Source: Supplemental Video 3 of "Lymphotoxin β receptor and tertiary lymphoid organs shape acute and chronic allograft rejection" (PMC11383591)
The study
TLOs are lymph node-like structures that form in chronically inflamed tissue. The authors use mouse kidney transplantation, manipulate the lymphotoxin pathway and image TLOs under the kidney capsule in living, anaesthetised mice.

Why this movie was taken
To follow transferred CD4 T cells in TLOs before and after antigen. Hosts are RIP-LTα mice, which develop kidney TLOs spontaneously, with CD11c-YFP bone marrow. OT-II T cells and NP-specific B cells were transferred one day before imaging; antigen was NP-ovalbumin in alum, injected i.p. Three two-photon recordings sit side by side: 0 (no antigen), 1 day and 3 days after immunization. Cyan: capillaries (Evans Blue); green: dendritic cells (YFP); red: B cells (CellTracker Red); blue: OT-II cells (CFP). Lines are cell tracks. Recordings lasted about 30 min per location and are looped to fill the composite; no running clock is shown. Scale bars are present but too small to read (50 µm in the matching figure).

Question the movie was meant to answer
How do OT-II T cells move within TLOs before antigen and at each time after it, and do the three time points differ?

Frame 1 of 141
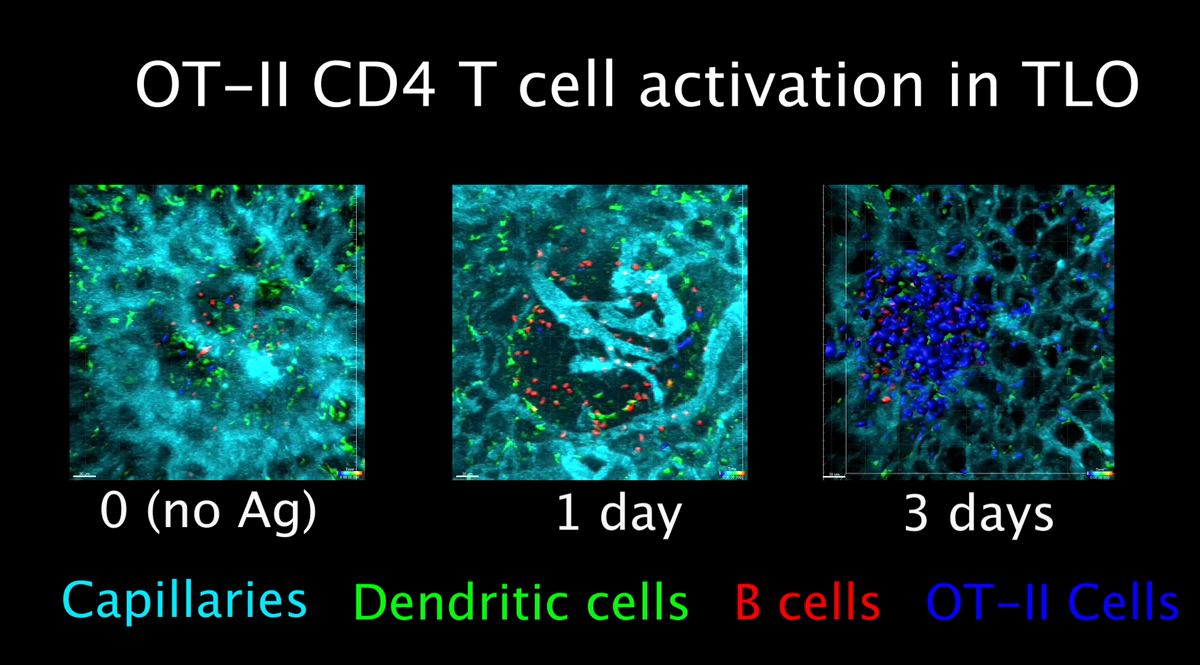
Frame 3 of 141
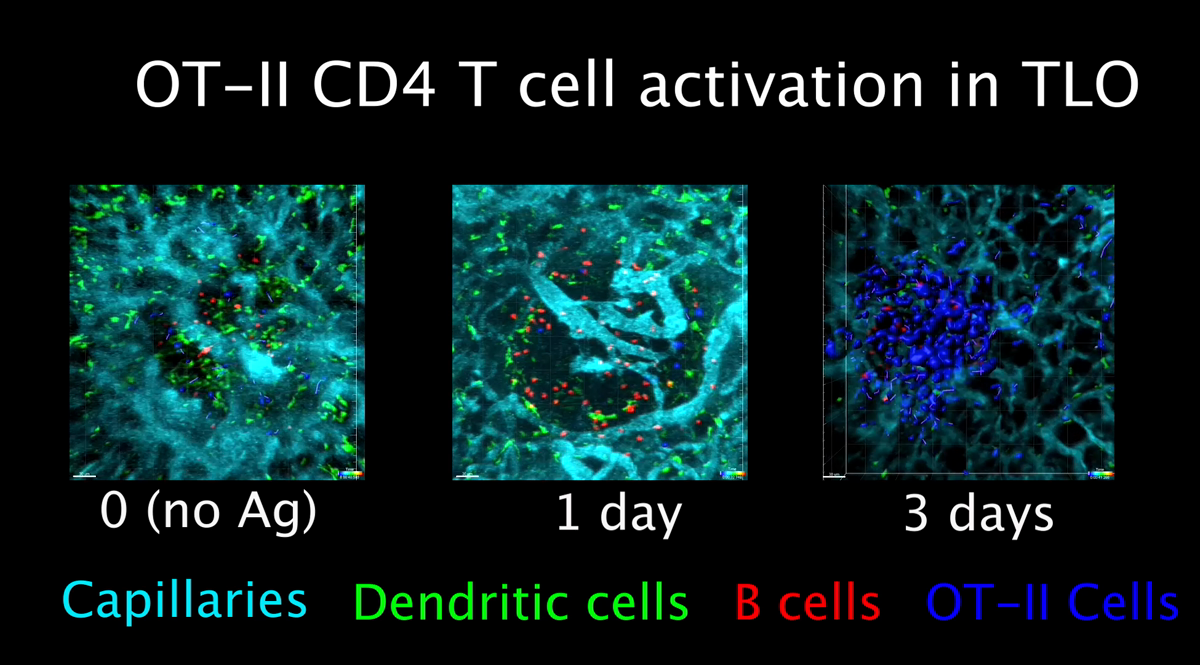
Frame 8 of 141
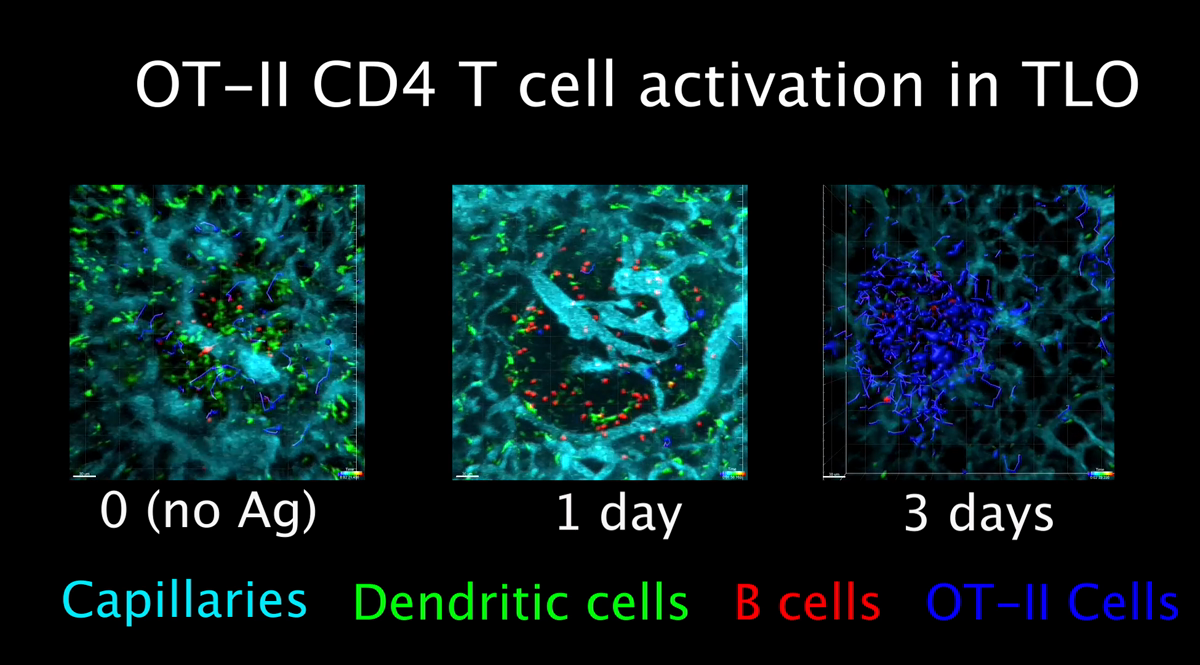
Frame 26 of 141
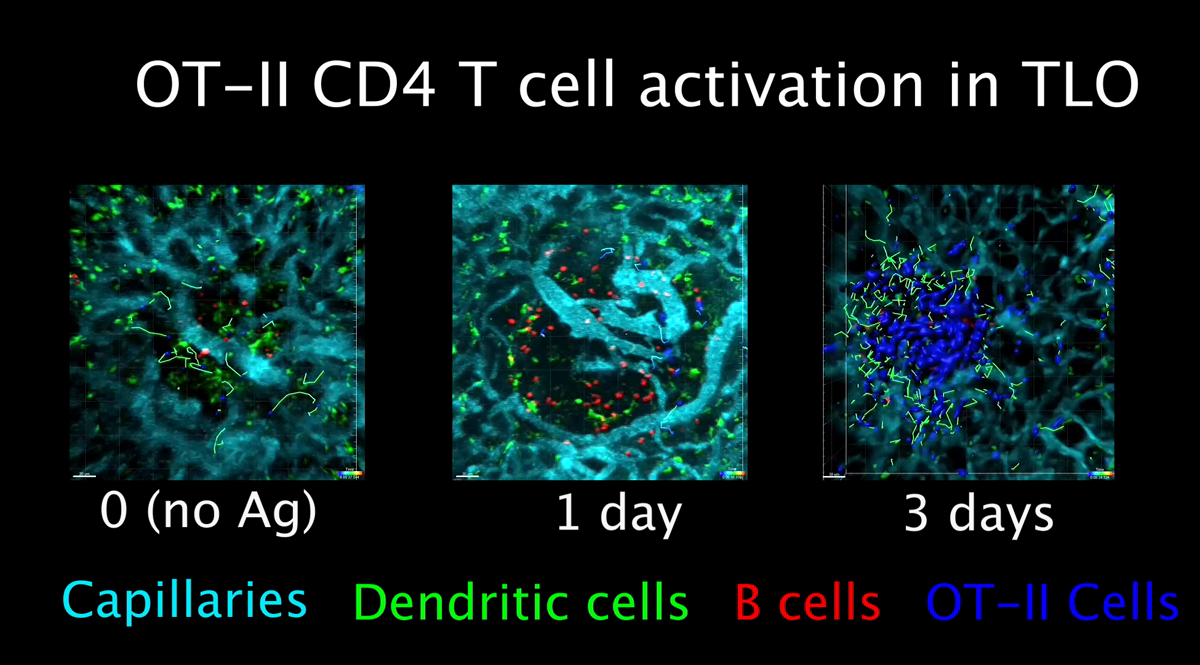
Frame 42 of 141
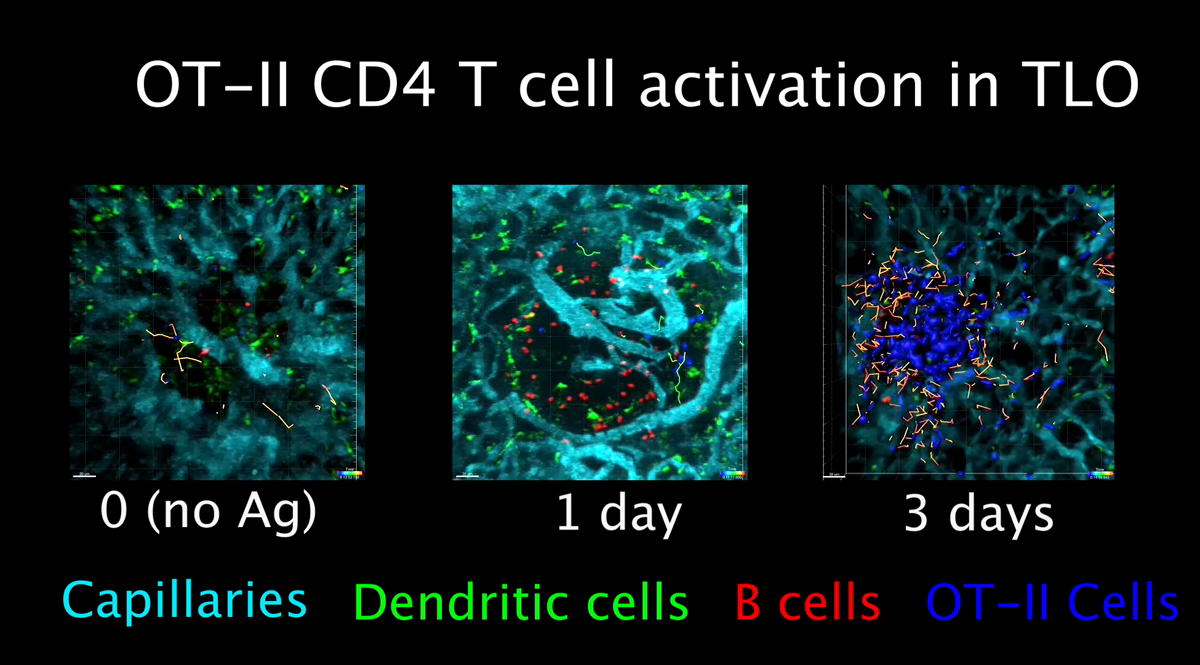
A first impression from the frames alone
Antigen-experienced OT-II cells mill individually inside an aggregate that keeps its outline and place. Seen: kinked tracks point in all directions on the flank and lower fringe. When the solid cell bodies stop being drawn at frames 43, 86 and 129, tracks also appear across much of the core. The aggregate's outline and a border B cell stay in place over one loop of about 14.5 minutes. Established: in lymph nodes, activated CD4 T cells regain motility after a phase of stable dendritic-cell contact. Inference: single-cell motility is uncoupled from exit, so a chemokine, stromal, adhesion or antigen-presenting-cell cue may confine cells without stopping them. The later loops are replays, so this is one observation at one site.

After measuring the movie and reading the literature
Moving T cells inside a steady kidney cluster
Three days after antigen, T cells in one lymph-node-like cluster in a mouse kidney keep changing places while the cluster as a whole does not spread, but the 14-minute recording is too short and too crowded to show that anything holds them in.

What could not be tested comes first. Whether anything holds these cells in needs 3D single-cell tracks, counts crossing the border, hours of recording and a blocking experiment. This movie has none of them. It is one TLO, one 43-frame recording, replayed, and Video 2 shows the same recording in another rendering.

The first reader saw two things: cells moving individually, and an aggregate that stays put.

The motion is real. Core bodies merge, and a step of about 6.5 um per frame is close to a cell diameter, so I did not trust the drawn core tracks and asked instead how long the OT-II pattern stays like itself. In 14 of 14 deep patches it is gone within 165 s, in both renderings, while 0 of 80 vessel patches change that much. One stationary OT-II body beside the aggregate keeps 0.91 after twenty frames. Arrested OT-I cells at 6 hours keep 0.90 after about 20 s, against 0.37-0.47 for deep OT-II. Three results weaken this: 7 of 20 arrested patches also lose their pattern by 167 s, dendritic cells inside the aggregate decorrelate too, and two small outside blue spots do not hold. Even so, a core of immobile cells with swapped identities is unlikely.

The claim of tracks across much of the core is overstated: deep track pixels are 1-2% at frame 43, against about 5% near the edge. The vanishing bodies are a last-frame display fault.

The aggregate is steady only in a broad sense. With dimming removed, its spread stays at 74-76 um and its centre within about 3 um. But the share inside its first outline slips from 0.52 to 0.45, and in Video 2 the brightest OT-II signal leaves its first outline (0.58 to 0.18) and shifts about 14 um. The interior rearranges and the exact edge changes.

None of this shows retention. At plausible assumed motility, free wandering would widen the cloud by only 4-9%, near the scatter of the measurement. Balanced entry and exit, or surrounding tubules, would look the same.

The source paper reports the motility half: slower on day 1, recovered on day 3, in the text and Figure 4E. I found nothing there on confinement or exit. Lymph-node work already describes confined CD4 swarms, recovered motility after about a day, and CD69/S1P1-linked sequestration (PMC4459086). What remains is a familiar lymph-node behaviour seen in one kidney TLO.

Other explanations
1. Core motion is only identity swaps between touching immobile cells. Against: turnover in 14 of 14 deep patches without tracks; at about 20 s deep OT-II is 0.37-0.47 and arrested OT-I 0.90. For: bodies merge, a step of about 6.5 um per frame (19 um/min x 20.6 s, inference) is near a cell diameter, and 7 of 20 arrested patches also lose their pattern by 167 s. As the whole account about 8%; as a contaminant of drawn core tracks about 60%.
2. Noise, flicker, focus or overlap. Against: vessels 0 of 80 below 0.3, one stationary OT-II body at 0.91, and Video 2 without OT-II surface objects agrees. For: inside dendritic cells decorrelate too, and two small outside blue spots do not stay correlated. About 10% as main cause.
3. Active retention (CCR7 ligand, S1PR1 loss, adhesion, APC). Compatible, untested; not separable from slow random walking, limits set by surrounding tubules, or balanced entry and exit.
4. Net outward or sideways movement. For: Video 2 bright signal leaves its first outline (0.58 to 0.18) and the main share falls 0.52 to 0.45. Against: RMS radius does not grow and the share beyond 20 um is 0.25-0.27 throughout in the main movie. Net outflow about 10%; internal rearrangement or depth-dependent dimming is likelier.
5. Bodies missing at frames 43, 86 and 129 as biology: they vanish on the last frame of each loop; rendering or last-time-point artefact, above 95%.

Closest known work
Nearest opened: PMC4459086. Same: CD4 T cells in reactive lymph nodes "often moving slowly in spatially confined swarms", detaching from DCs after about 1 day and regaining motility, with CD69 up and S1P1 down aiding sequestration. Differs: lymph node, DO11.10, recovered speed below naive (8-10 um/min). Left as new: the same picture in one kidney TLO, with day-3 speed near the no-antigen speed, and that speed is already plotted by the source.
PMC11383591 (source, opened): reports the motility half.
PMC3445505 (opened): activated T cells still CD69+ on day 3 at reduced level, S1PR1 signalling restored by day 3; no cluster imaging.
PMC6143661 (opened): LFA-1/ICAM-1 aggregates retain CD8 cells in tumours; CD8, tumour, with blockade.
PMC5705559 (abstract only): S1P promotes persistence of activated CD4 T cells in inflamed ear.
PMC4678289 (abstract only): artery TLOs recruit and prime CD4 T cells.

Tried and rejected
Single-frame outline IoU (0.51-0.81): noisy and contaminated by early blue tracks. Fixed-threshold spread: confounded by dimming, replaced by fixed-number-of-pixels spread. Pixel persistence (9.6% of aggregate pixels blue in over 85% of frames): uninformative without a density null. Re-linking single OT-II cells: not attempted, bodies merge. One motion-control run failed for memory, redone as a check. Eight literature searches found no kidney-TLO egress imaging; they cover open titles and abstracts only.

